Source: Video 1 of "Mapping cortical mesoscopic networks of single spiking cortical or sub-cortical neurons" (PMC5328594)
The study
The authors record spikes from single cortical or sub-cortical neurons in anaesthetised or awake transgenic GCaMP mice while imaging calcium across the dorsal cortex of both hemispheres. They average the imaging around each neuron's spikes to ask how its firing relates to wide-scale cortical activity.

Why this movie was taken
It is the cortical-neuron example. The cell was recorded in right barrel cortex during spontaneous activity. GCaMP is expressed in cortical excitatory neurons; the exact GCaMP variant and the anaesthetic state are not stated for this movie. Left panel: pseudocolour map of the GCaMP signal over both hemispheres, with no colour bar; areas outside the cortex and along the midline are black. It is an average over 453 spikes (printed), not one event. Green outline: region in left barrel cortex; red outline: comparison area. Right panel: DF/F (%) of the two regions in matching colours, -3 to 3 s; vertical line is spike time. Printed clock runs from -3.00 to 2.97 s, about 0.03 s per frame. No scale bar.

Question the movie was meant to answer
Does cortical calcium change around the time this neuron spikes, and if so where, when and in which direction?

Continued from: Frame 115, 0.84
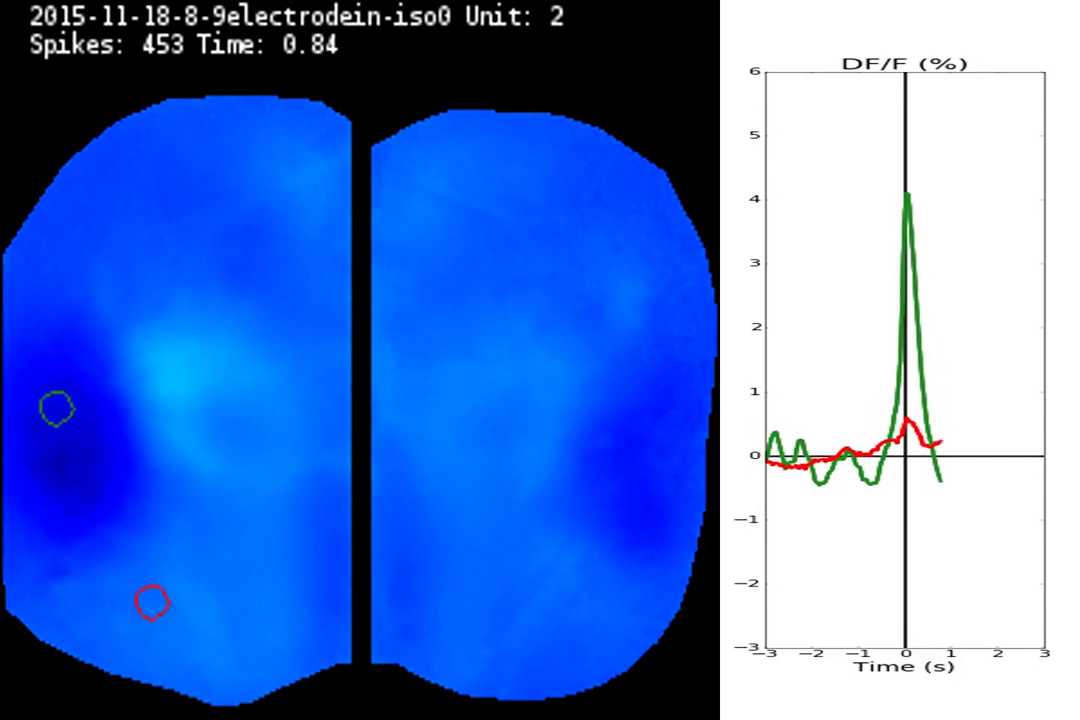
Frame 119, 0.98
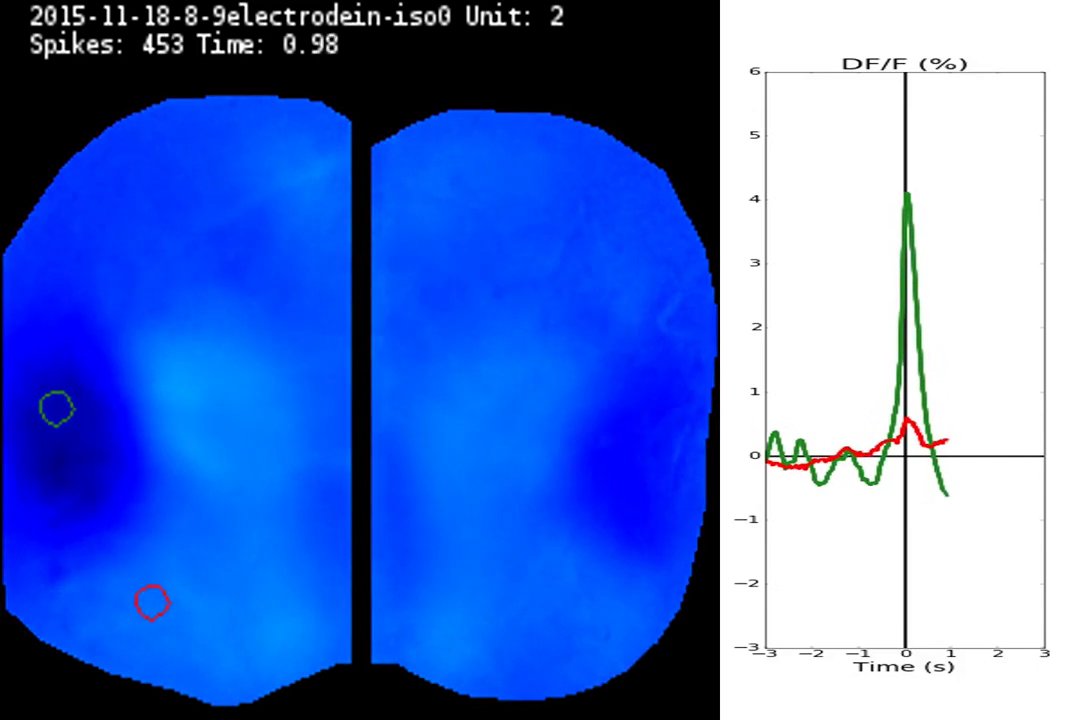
Barrel cortex sinks further below its average on both sides, and the left undershoot now clearly exceeds the pre-spike troughs. The left region falls from about -0.5% to -0.7%, as its darkest core extends forward into the outlined area. The right lateral field deepens with it but stays shallower, matching the weaker response there. Because the dip is largest where the surge was strongest, it is probably an after-effect of that surge rather than residual fluctuation.

Reduced firing and increased blood volume remain the main explanations. The curved line near the right lateral edge does not help to choose: it shows only about half of its neighbours' signal whether they are above or below average, as a fixed structure such as the electrode or a large vessel would.

The later-recruited left somatosensory remnant fades into a diffuse plateau, as expected if its calcium is still clearing. The comparison area holds near 0.25%, and posterior medial cortex brightens faintly on both sides, so the suppression remains regional.

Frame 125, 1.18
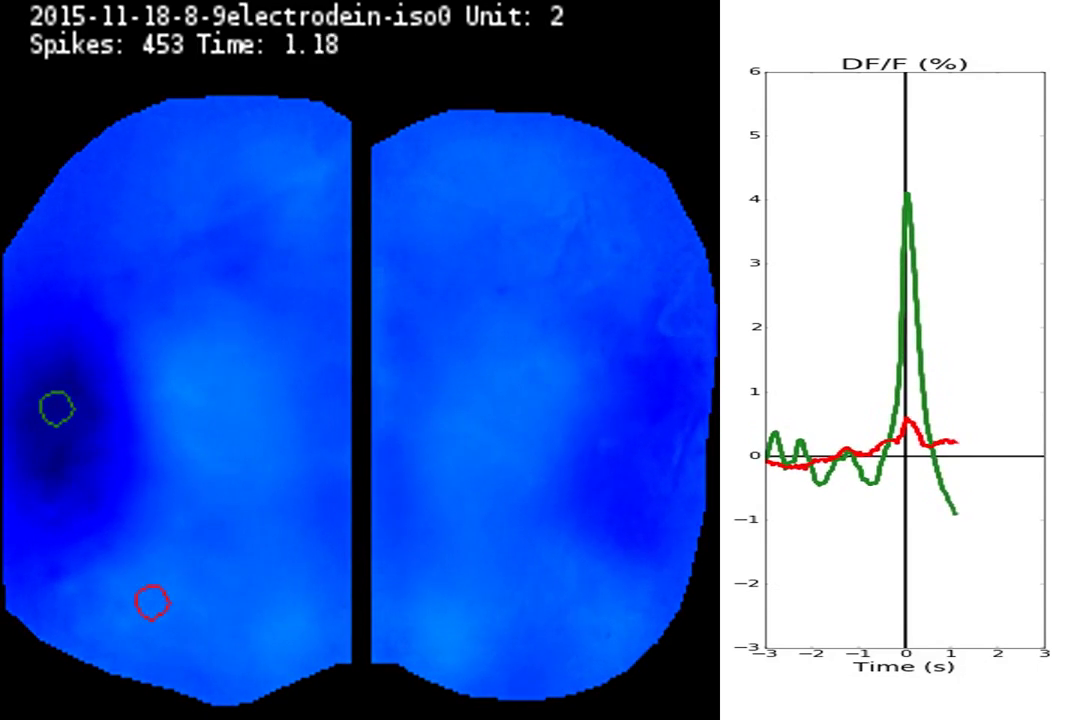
The left barrel cortex reaches the bottom of its first dip while the right field has begun to recover, so the after-effect of the surge now differs in timing as well as depth. The left region falls from about -0.7% to between -0.85% and -0.9% by 1.1 to 1.15 s, then levels off. Its darkest point moves forward from behind the outlined area into it. On the right, the lateral dip bottoms near -0.35% at about 1.1 s, then pales, mainly posteriorly.

A trough that takes a second after the surge to form suits a slow blood-volume increase. Fine vessel-shaped lines also emerge across frontal cortex on both sides although calcium there is close to its average, which supports some blood absorption in that area. Prolonged loss of excitatory drive could still produce the barrel dip, and GCaMP alone cannot separate them.

The later-recruited medial somatosensory cortex fades further toward its surroundings, as residual calcium clears. The comparison area stays just above 0.2%, so the suppression remains regional.

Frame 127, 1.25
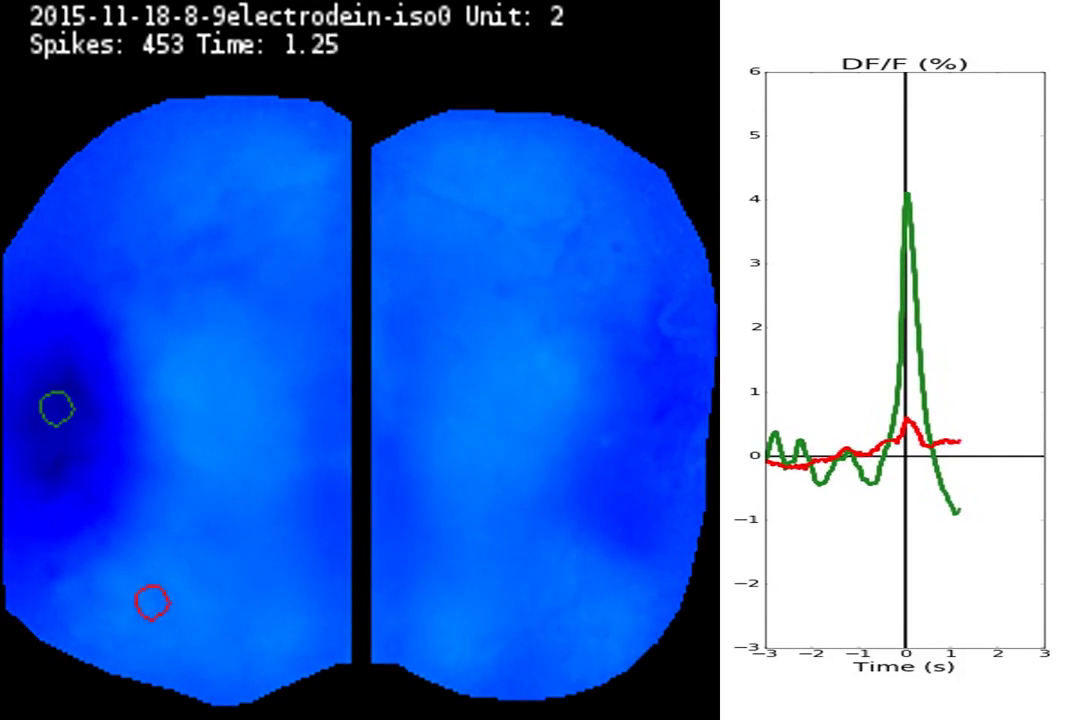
The left barrel cortex begins to recover, while frontal cortex and the somatosensory cortex medial to the barrel fields gain signal on both sides. The left region climbs from about -0.85% to -0.7% in 0.07 s, and the dark zone lightens and contracts with it, including its posterior part, where the dip began. The right lateral dip keeps paling and is nearly back to average, so the right field still leads the recovery.

Because frontal and medial cortex brighten bilaterally rather than continuing to fade, more than calcium clearance is now involved. Shared excitatory drive is probably returning over much of sensorimotor cortex and lifting the barrel fields with it. Receding blood volume could also lighten the dip, but a turn this quick fits a slow vascular trough less well.

The posterior medial patches dim slightly and a strip beside the midline darkens, so the rise is not global. The comparison area stays just above 0.2%.

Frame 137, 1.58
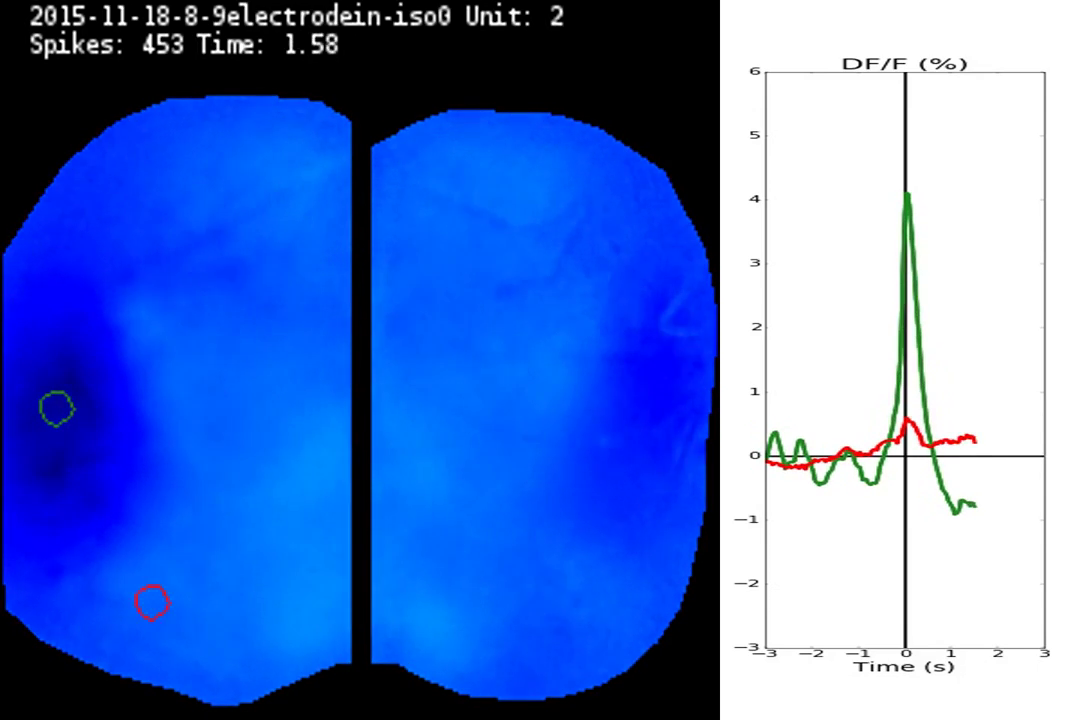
The recovery of left barrel cortex stalls, and excitation in sensorimotor cortex moves toward the posterior midline. The left region rises only to about -0.65% by 1.3 to 1.4 s, then slips back to roughly -0.8% as its dark core deepens again. The brief upturn I read as the start of recovery now looks like a small ripple on a lasting trough. The right lateral field also darkens again, farther forward than before, so its lead in recovery has not held.

The bilateral rise is strongest near 1.4 s and spans frontal as well as medial somatosensory cortex. It then fades while the probable retrosplenial strip, dark until about 1.35 s, brightens to nearly 0.4% on both sides. This repeats the order of the surge and of two cycles before the spike, which suggests that a spontaneous network rhythm resumes.

A sustained barrel trough with ripples fits a slow increase in blood volume overlaid by fluctuating activity. Vessel-shaped lines in frontal cortex are now at their clearest and stay while the calcium there rises and falls, as a slow vascular change would. Lasting loss of excitation in barrel cortex remains possible. The comparison area peaks near 0.3%, then eases to about 0.2%.

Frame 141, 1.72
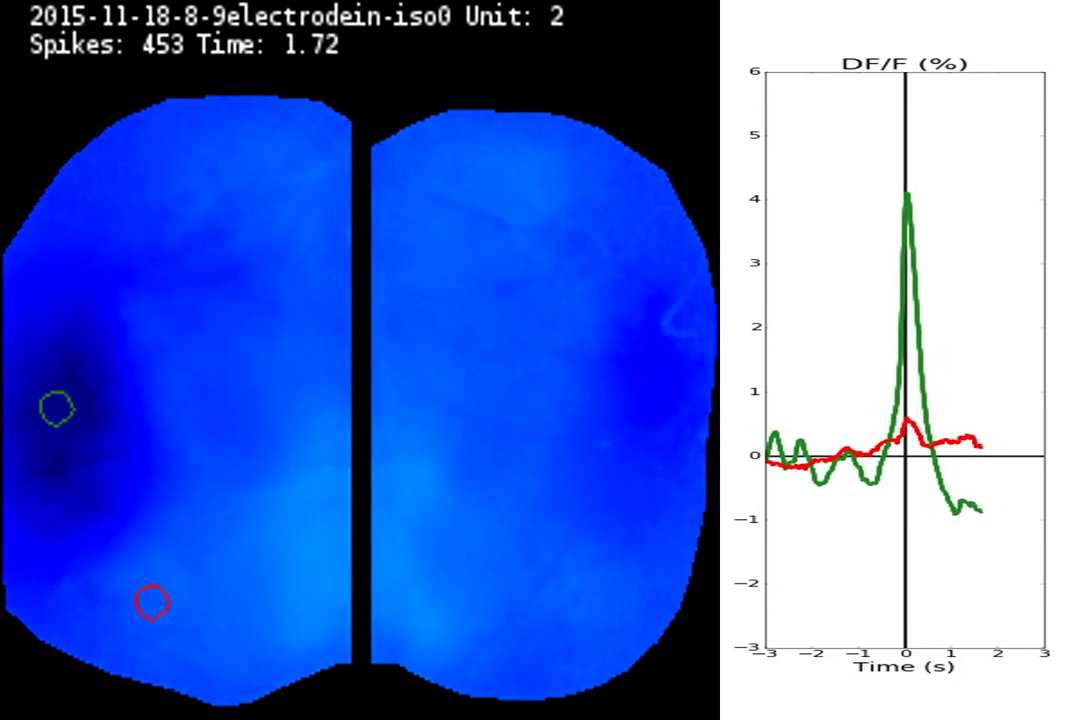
The barrel trough deepens again as the sensorimotor excitation completes its shift toward the posterior midline and begins to die away. The left barrel region slips from about -0.8% to -0.9%, as low as its earlier minimum, and its darkest core merges around and behind the outlined region. Somatosensory cortex just medial to it loses the signal it gained near 1.4 s, while the probable retrosplenial strip peaks on both sides around 1.65 s and then fades slightly. This completes the rise and turn of the lateral-to-midline sequence, though one averaged sequence still cannot separate propagation from staggered local fluctuations.

The right lateral dip also darkens mildly in its anterior part, so the barrel fields again move together, unequally. The comparison area falls from about 0.2% to just above 0.1%, so a weak, wider loss of excitation, or wider blood absorption, probably adds to the local trough. A barrel minimum revisited 0.6 s later favours a lasting after-effect with ripples over a single brief inhibitory episode.

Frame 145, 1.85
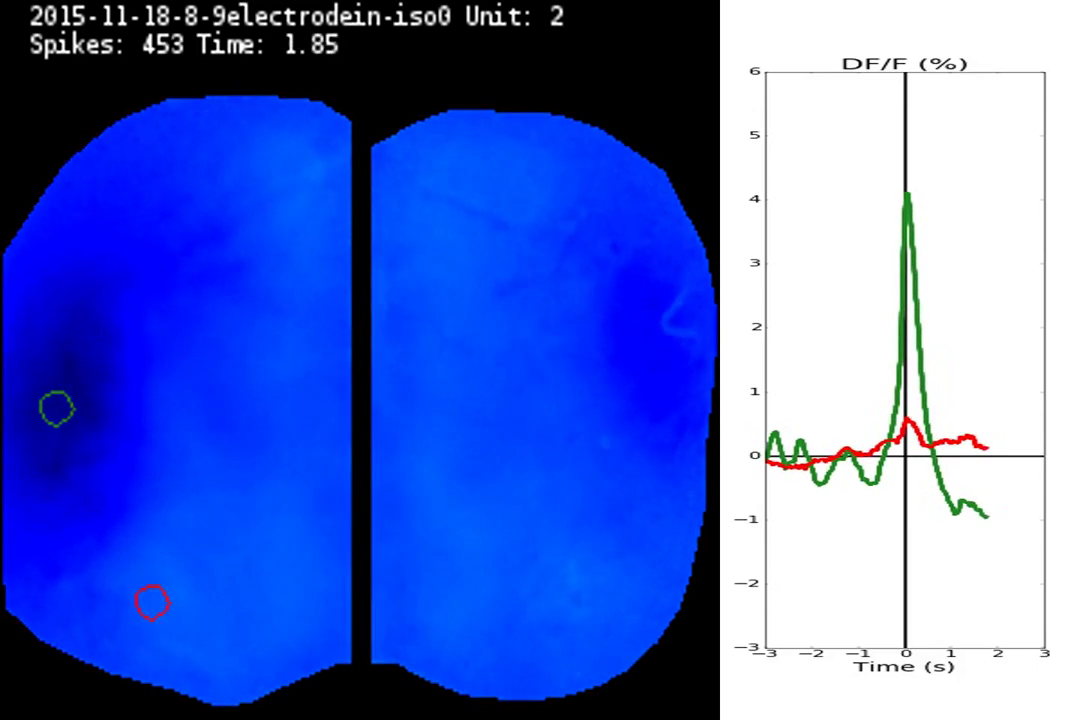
The probable retrosplenial cortex loses its late excitation on both sides, while the barrel trough passes its lowest level and shifts forward. The midline strip fades almost into its surroundings within 0.13 s. That speed fits calcium clearing after firing drops better than a slow blood-volume change, so this lateral-to-midline sequence has now run its course.

The left barrel region touches about -0.95% near 1.75 to 1.8 s, just below its earlier minimum, and then levels off. The posterior part of its dark zone lightens while anterolateral cortex ahead of it darkens. On the right, the lateral dip likewise deepens mainly in front, so both hemispheres share this forward shift. A uniform blood-volume increase would not move this way. Probably a new loss of excitation in anterior sensory cortex is riding on the lasting trough, although vascular beds responding at different times could look similar. The comparison area stays just above 0.1%, so the deepest suppression remains regional.

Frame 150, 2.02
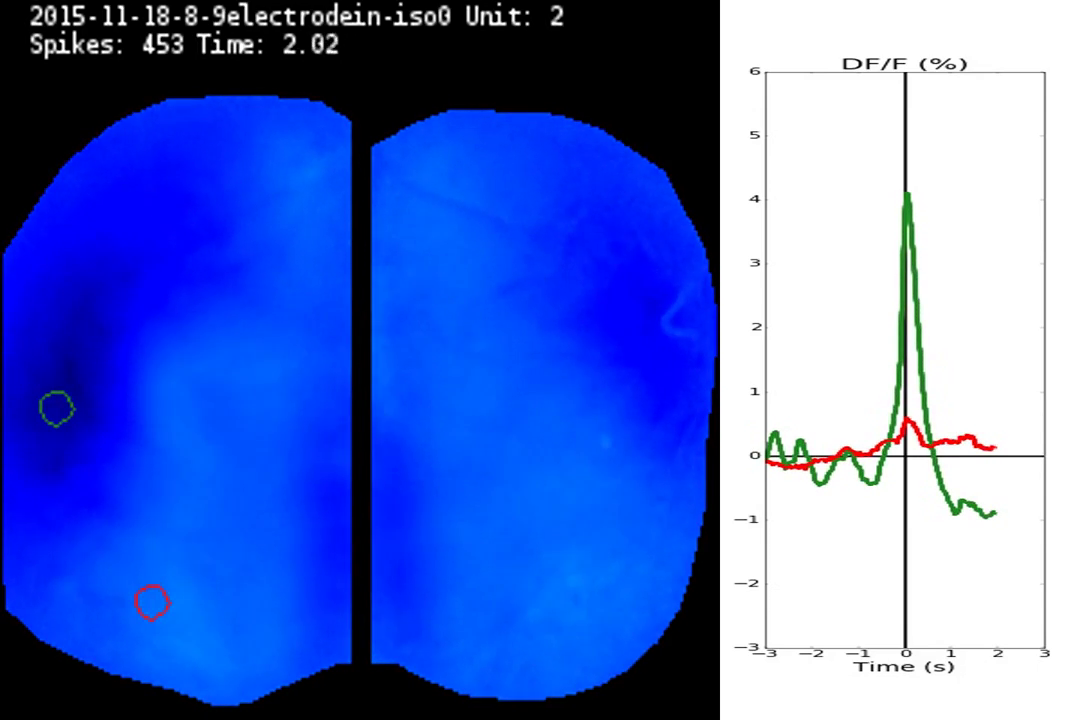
The probable retrosplenial cortex now falls below its surroundings on both sides, while medial somatosensory cortex gains excitation again. The midline strip drops below its average near 1.9 s, and by 2.02 s a broad band between it and the left barrel field has brightened, with a weaker match on the right. A similar opposition appeared about 0.7 s earlier, but then frontal cortex rose too; now it does not, so this may be a different event rather than the same cycle starting again. A change this quick, opposite in neighbouring areas and mirrored across the midline, fits switching excitatory drive better than slow blood flow, though the large midline veins could add to the strip's dip.

The left barrel region lifts slightly, from about -0.9% to -0.8%, so the returning drive hardly reaches it. Its dark zone contracts behind, while anterolateral cortex stays low and the right dip extends forward and medially, continuing the shared forward shift. The comparison area rises from just above 0.1% to about 0.2%, so its region joins weakly.

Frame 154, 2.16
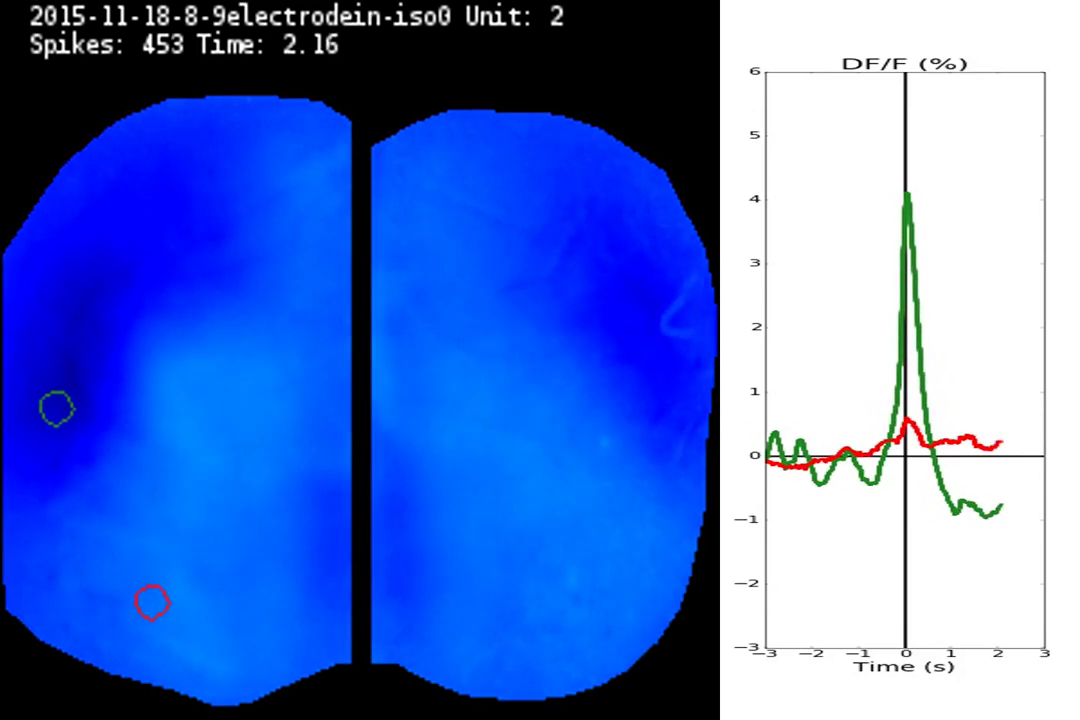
Medial somatosensory cortex strengthens its renewed excitation on both sides, and the barrel trough eases alongside it. On the left, the medial patch gains signal steadily and becomes the brightest territory, probably spanning trunk and limb somatosensory and parietal cortex; the right counterpart is broader and weaker. Medial cortex therefore rises for a second time since the surge, but frontal cortex still does not join and the retrosplenial strip is only starting to lighten, so the earlier sequence is at best partly repeated.

The left barrel region climbs from about -0.8% to -0.7% as its dark zone retreats from behind, leaving an anterolateral arc. The right dip also withdraws posteriorly. Returning synaptic drive probably adds to a slowly fading after-effect, though receding blood volume could contribute, and the earlier ripple warns against calling this recovery.

The comparison area stays just above 0.2%, so its region still takes little part.

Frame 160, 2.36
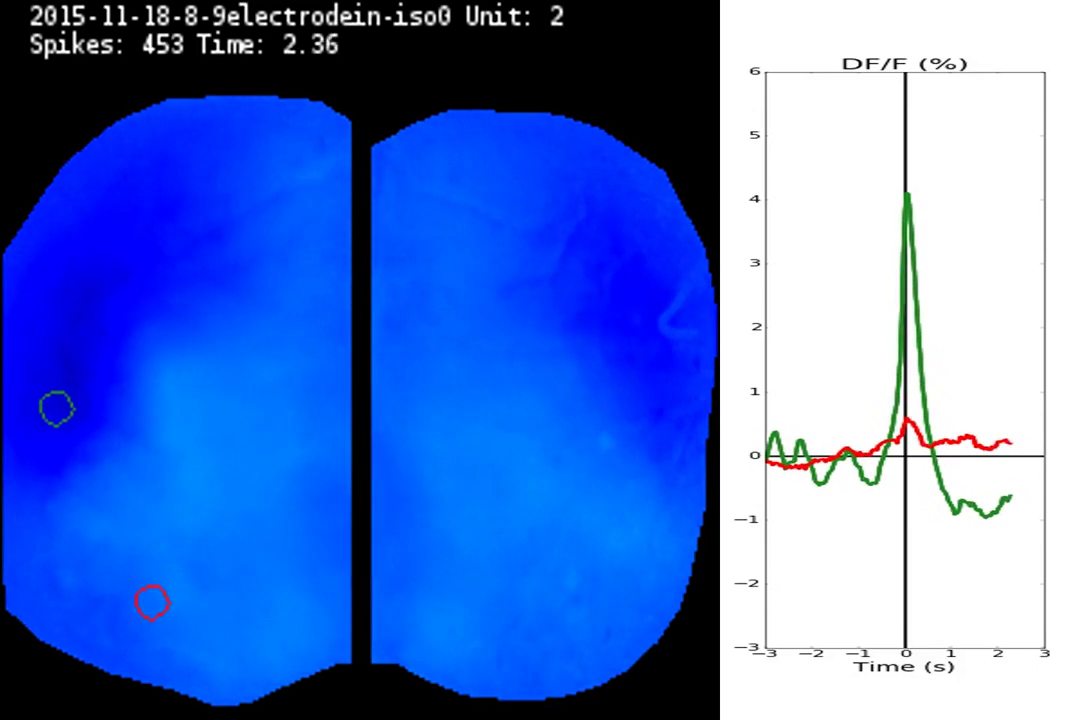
Excitation in medial somatosensory cortex peaks and spreads toward posterior cortex, while the left barrel trough continues to ease. The left medial patch is strongest near 2.2 s, at about 0.4%, then softens as more posterior-medial territory brightens on both sides. The probable retrosplenial strip climbs out of its dip to about 0.15%, still below the cortex beside it. That is a return toward average rather than a handover like those near 0.34 and 1.65 s. The two medial peaks are about 0.85 s apart, longer than the 0.7 s between the retrosplenial dips, so no fixed cycle is evident.

The left barrel region rises from about -0.7% to -0.55%, above its earlier ripple, and its dark core fades to a weak anterolateral arc. The right dip also shrinks and pales. Returning synaptic drive and a receding vascular effect probably both contribute; because the barrel rise continues as the medial patch softens, it is not simply following that patch. The comparison area stays near 0.2%, so its region still takes little part.

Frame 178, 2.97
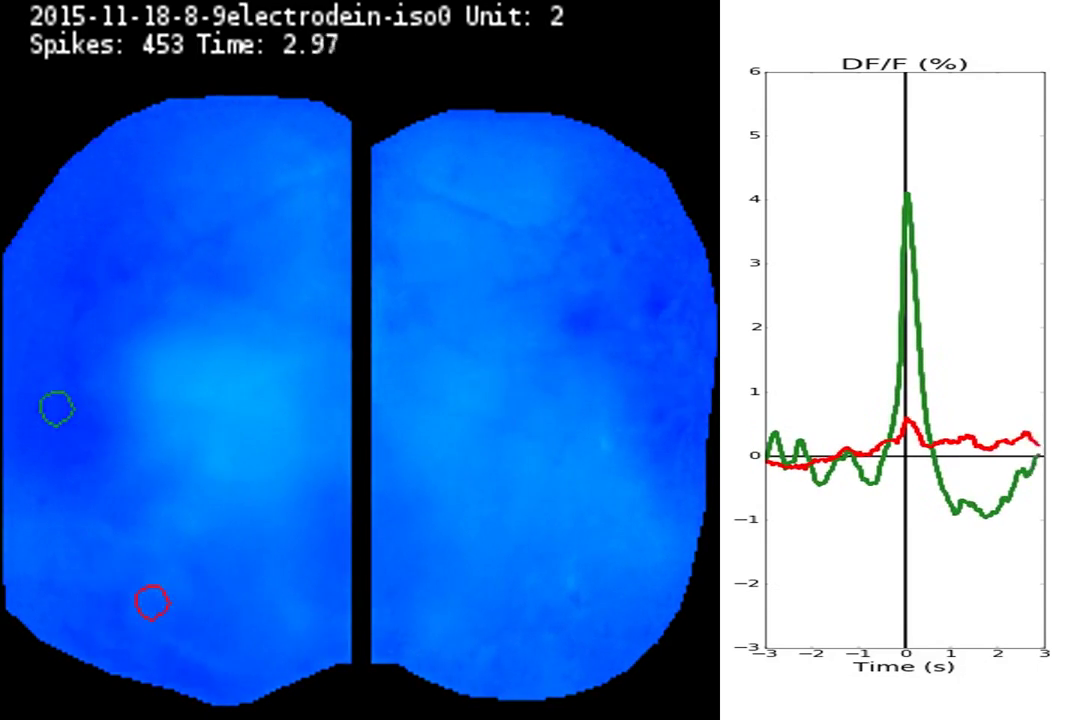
The left barrel cortex returns to its average level, ending an after-effect that lasted more than two seconds, while medial somatosensory cortex gains a new wave of excitation. The left barrel region climbs from about -0.55% to -0.2% by 2.6 s, pauses, then reaches zero near 2.9 s. The right dip also shrinks to small remnants. Receding blood volume and returning synaptic drive could both lift the trough, and this movie cannot separate them.

The left medial patch strengthens from about 2.75 s and is still brightening at the end; the right rises more weakly, and frontal cortex gains signal on both sides. The probable retrosplenial strip dips briefly on both sides near 2.56 s and then recovers to about 0.2%, without rising above its neighbours. Medial excitation recurs, but a midline peak did not follow its second rise, so a regular lateral-to-midline cycle is not secure.

The comparison area peaks near 0.35%, then falls below 0.2%. Overall, this neuron's spikes accompany a brief, bilateral barrel–frontal surge that starts before the spike and passes to medial and retrosplenial cortex, followed by a slow, regional dip.

